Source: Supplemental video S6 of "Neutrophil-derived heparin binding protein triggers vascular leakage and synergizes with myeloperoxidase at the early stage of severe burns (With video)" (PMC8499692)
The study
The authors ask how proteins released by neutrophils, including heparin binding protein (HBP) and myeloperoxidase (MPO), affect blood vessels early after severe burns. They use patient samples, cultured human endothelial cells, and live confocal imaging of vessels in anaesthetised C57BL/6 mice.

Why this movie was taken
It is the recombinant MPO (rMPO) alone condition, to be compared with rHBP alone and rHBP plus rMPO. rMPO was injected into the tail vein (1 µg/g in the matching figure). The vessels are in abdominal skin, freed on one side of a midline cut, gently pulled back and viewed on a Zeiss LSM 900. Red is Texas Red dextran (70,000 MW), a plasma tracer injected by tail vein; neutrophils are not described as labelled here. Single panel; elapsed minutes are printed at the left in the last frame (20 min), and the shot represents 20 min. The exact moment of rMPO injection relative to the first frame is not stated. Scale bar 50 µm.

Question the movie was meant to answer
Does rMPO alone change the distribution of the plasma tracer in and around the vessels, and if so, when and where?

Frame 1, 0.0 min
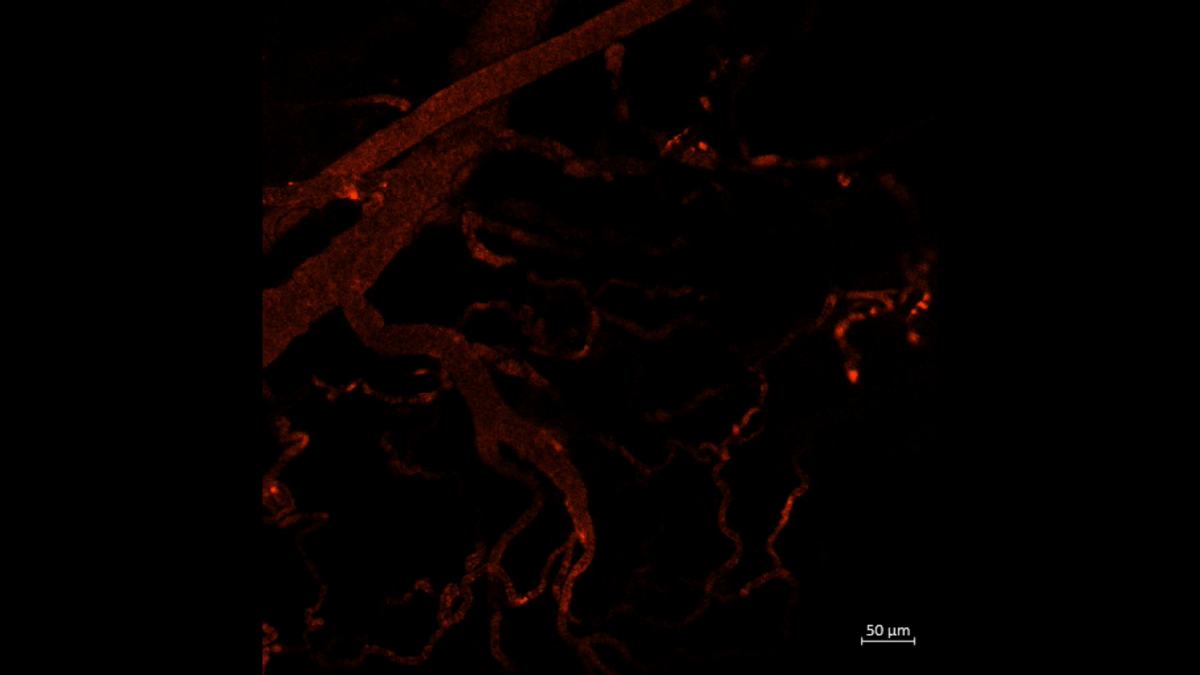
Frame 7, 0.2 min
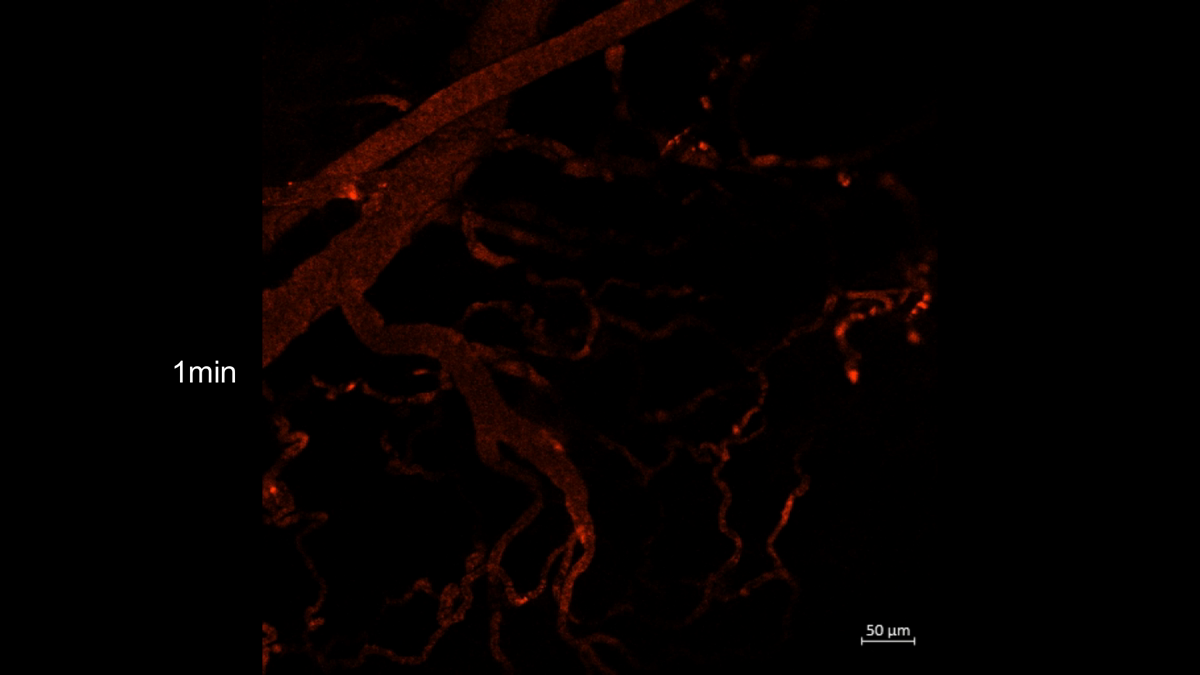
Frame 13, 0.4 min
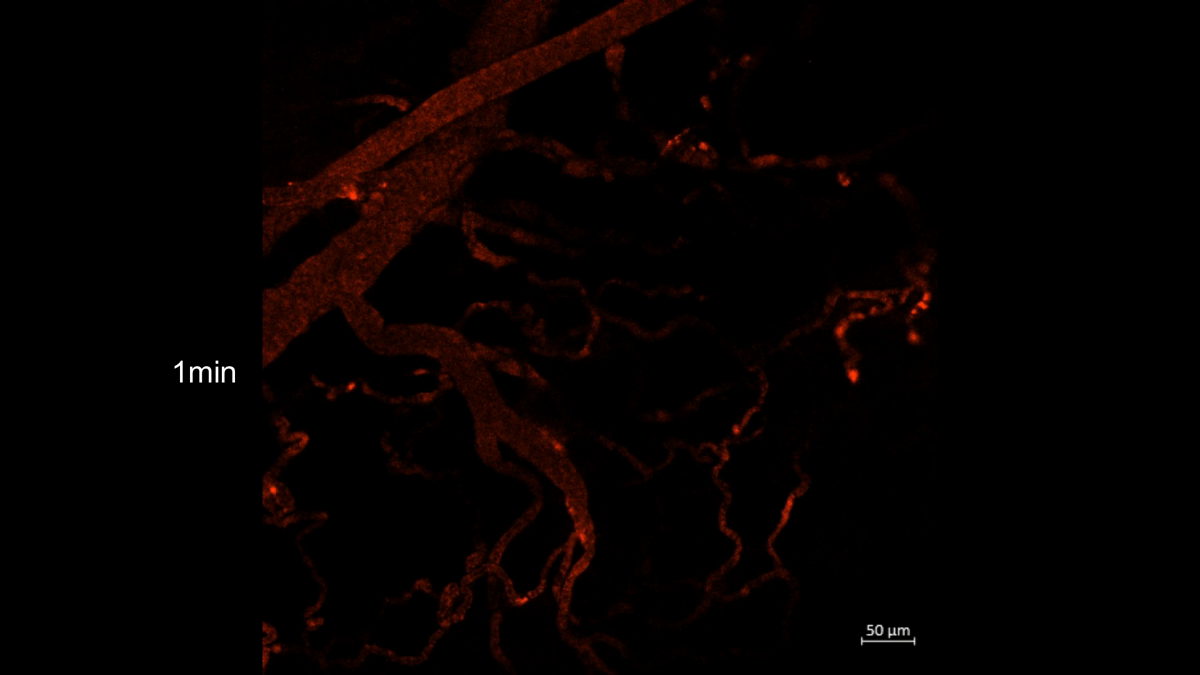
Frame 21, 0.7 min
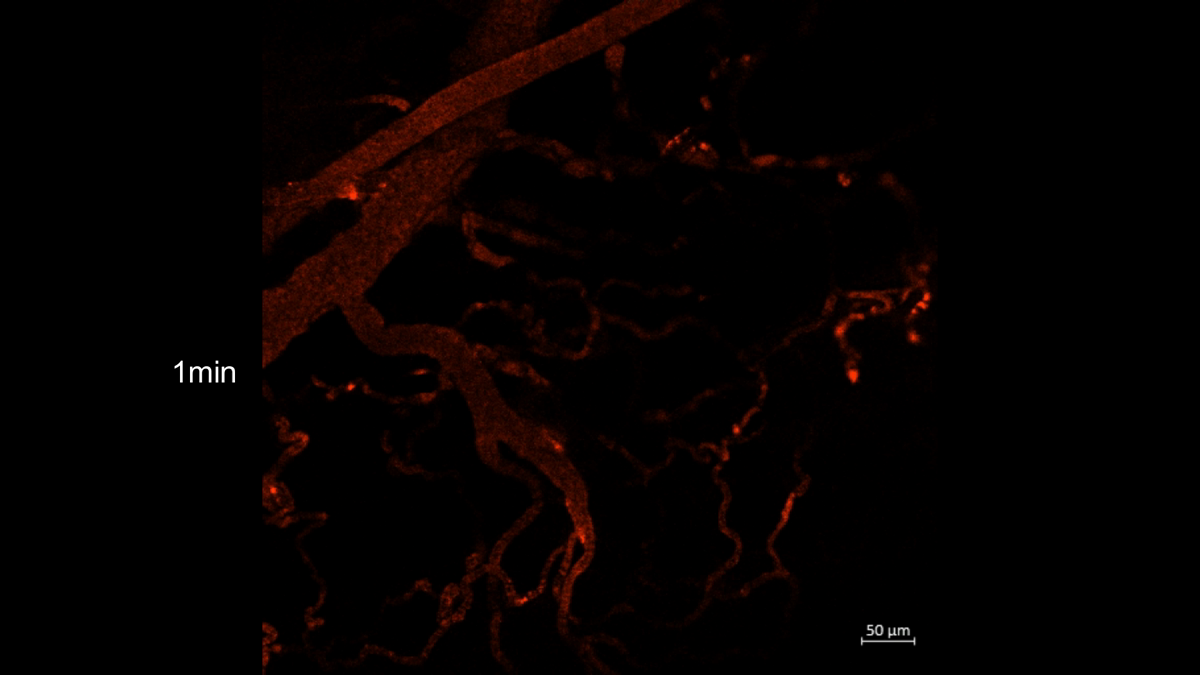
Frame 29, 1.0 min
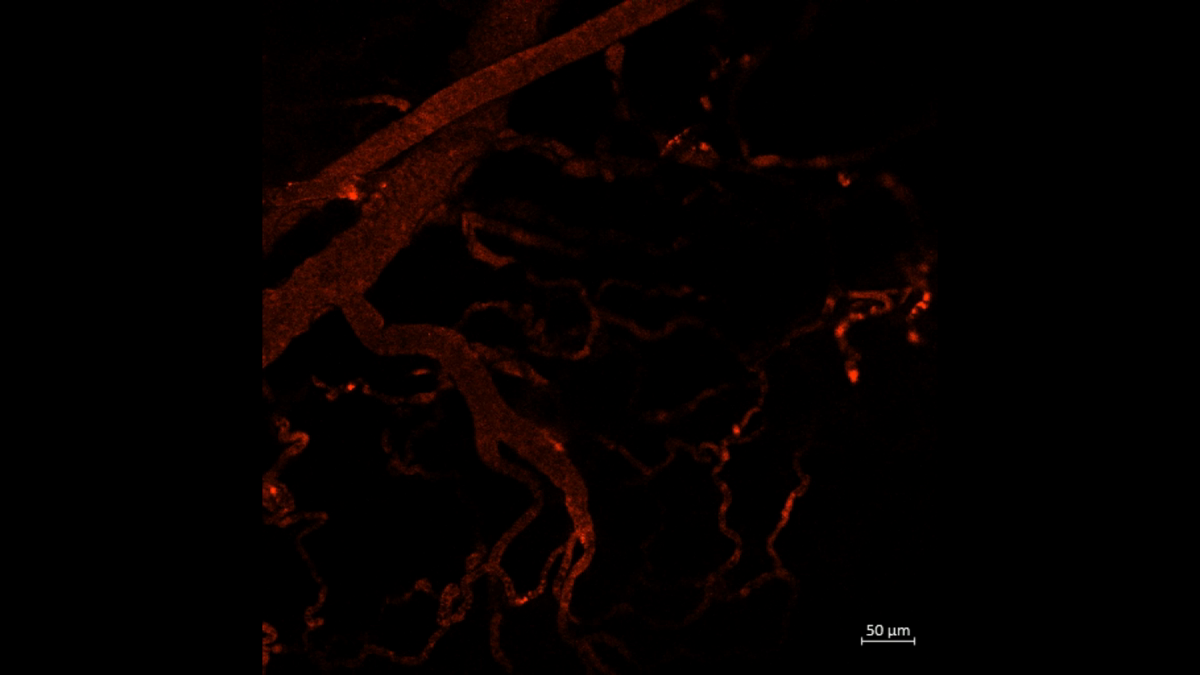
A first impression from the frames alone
The main leak grows from one wall site that already held extra dextran in the first frame. A small bright point sits on the trunk margin at 0 min. It is a streak by about 4 min, a patch by 8 min and a ragged core with a graded haze from about 10 min, and the kymograph shows one continuous, stationary source. Blood slides past it, so it belongs to the wall or lies just outside it. Notes 0-4 passed over it as no leak. Inference: the site may have been primed before visible escape, by a weak junction, surgical injury or a perivascular macrophage, rather than being a random place opened by rMPO. Refocusing at about 10.4 and 10.8 min inflates its size, but the slow widening before then remains.

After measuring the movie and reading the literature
Leak grows around an early bright wall spot
In one mouse given MPO, the largest visible dye leak (1 of 2 main leak areas in 1 movie) grew around a point on a small vein that was already about three times brighter than the blood beside it in the first frame, but focus drift, the lack of a pre-injection recording and many bright spots that did not become main leaks leave its cause unknown.

First, what is missing. Whether an early wall spot foretells a leak needs depth, a pre-injection baseline, a vehicle arm and repeat fields; none exists in these files. The one predictive test possible came out against the idea: 89 early bright maxima, this one fourteenth in contrast, and only two main haze sources. The finding is therefore one site in one movie.

At that site the first reader saw correctly. In frame 1 a compact spot on the outer margin of the small venule, opposite its side branch, is about 3.2 times the adjacent blood and far above trunk variation. It becomes a streak by 4-5 min, a patch by 8 min, and a saturated core with a graded halo after 10 min. Before clipping, signal 9 µm outside the wall line rose from 0.70 to 1.55 of lumen.

Several measurements cut the other way. The bright centre moves about 10 px before the refocus, because the upper end and a second parallel strand take over, and the original spot fades. Haze/lumen at 28 µm is flat until about 10.3 min, and the shoulder ratio dips at 8.3 min. Neighbouring points on the same bank also rise. A refocus at 10.3-10.5 min raises haze at the site by 56% in one step while the large vein and arteriole-like vessel dim 10-15%. Haze then climbs until about 15 min while the lumen dims, so real escape is likely; but the paper's 'approximately 11 min' onset nearly coincides with that step.

Cause and mechanism are untested. A glow already lies outside the wall in frame 1, so leakage may have begun before recording. A fine capillary points toward the site early and then fades, and the two-strand patch makes a capillary mouth or loop a serious rival. Weak junction, surgical injury and macrophage uptake are guesses, and rMPO as the trigger is not shown by this movie. Lumen texture creeps past the core, reverses near 9 min and becomes nearly static; slowed flow is likely, but sharper focus may contribute.

None of the five other movies opened can test the link. The nearest paper opened, PMC5976979, already reports local, repeated leakage at one vulnerable point of a venule with Texas Red dextran; PMC6048163 shows discrete leak points after VEGFA. What remains is a single case with a visible early spot. The source reports the leak but, in the passages and Figures 2-6 seen, not its origin.

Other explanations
1. Mouth or short loop of a capillary at another depth, brought into focus by drift, with leakage there or nearby (about 25%). For: a faint capillary runs from about (645,470) to (602,437) toward the site early and fades later; the patch resolves into two strands with a dark slit. Against: no clear join seen; halo expands while lumen dims.
2. Ongoing low-grade leak from dissection before frame 1, unrelated to rMPO. This is a cause within the best explanation, not an exclusive rival (about 35-40% as the cause). For: glow outside the wall at frame 1; blunt dissection; no vehicle arm in this movie. Against: S2 sham shows no such leak on the sheet.
3. Tracer in a perivascular macrophage, or on an adherent cell or clot (about 10%). For: fixed, compact spot. Against: no cell label; patch and haze exceed one cell.
4. Focus, gain or saturation artefact for the whole sequence (about 15%). For: lumen brightens 4x; one-step refocus inflates haze. Against: shoulder rises before clipping; haze grows for about 5 min after the refocus.
Flow slowing accompanies the leak: cause, consequence or sharper focus are not separated.

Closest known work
NEAREST: PMC5976979 (opened, passages). Two-photon imaging of cremaster venules with Texas Red dextran: leakage under fMLP was local, arose at a 'vulnerable point', and two leak events occurred at the same site, with neutrophils near it. Same: focal venular leak at a fixed place, same tracer class. Differs: topical fMLP, cremaster, labelled neutrophils. What is left as new: one instance, after intravenous rMPO in skin, in which a bright wall spot was visible before the obvious halo; no such early spot is described in the passages read.
PMC6048163 (opened, passages): ear dermis, discrete leakage points after intradermal VEGFA, starting in under 2 min, timed just outside the wall. Differs: agonist; no forecast of sites from early brightness in the passages read.
PMC11638295 (not opened, abstract): organ-dependent VEGFA leakage on endothelial NRP1 loss.
PMC8499692: source, opened.
Searches on macrophage-linked or pre-existing leak sites gave no closer match; a limited search.

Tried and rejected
Rigid drift as cause of growth: rejected, 2-3 px in total. Noise in frame 1: rejected. Saturation as the whole cause: rejected for shoulder growth before 6.8 min. Strict single stationary source: weakened by the centroid shift and second strand. Early brightness as predictor: came out against. 13 of 89 maxima had higher local contrast, mostly capillary loops; a brighter spot at the large-vessel wall (353,195; 3.58) showed no rising haze (31.7 to 13.6), though that region dims with focus and its ring includes vessel. The second haze source, (909,264), lies near early bright pixels (924,268) and (922,304), but with so many maxima a chance match is easy. Clear far haze before the refocus: not supported at 28 µm after normalising. Wall controls are contaminated where neighbouring vessels enter the window, and several neighbouring outer-bank points also rise, so they are only qualitative and do not isolate the spot.

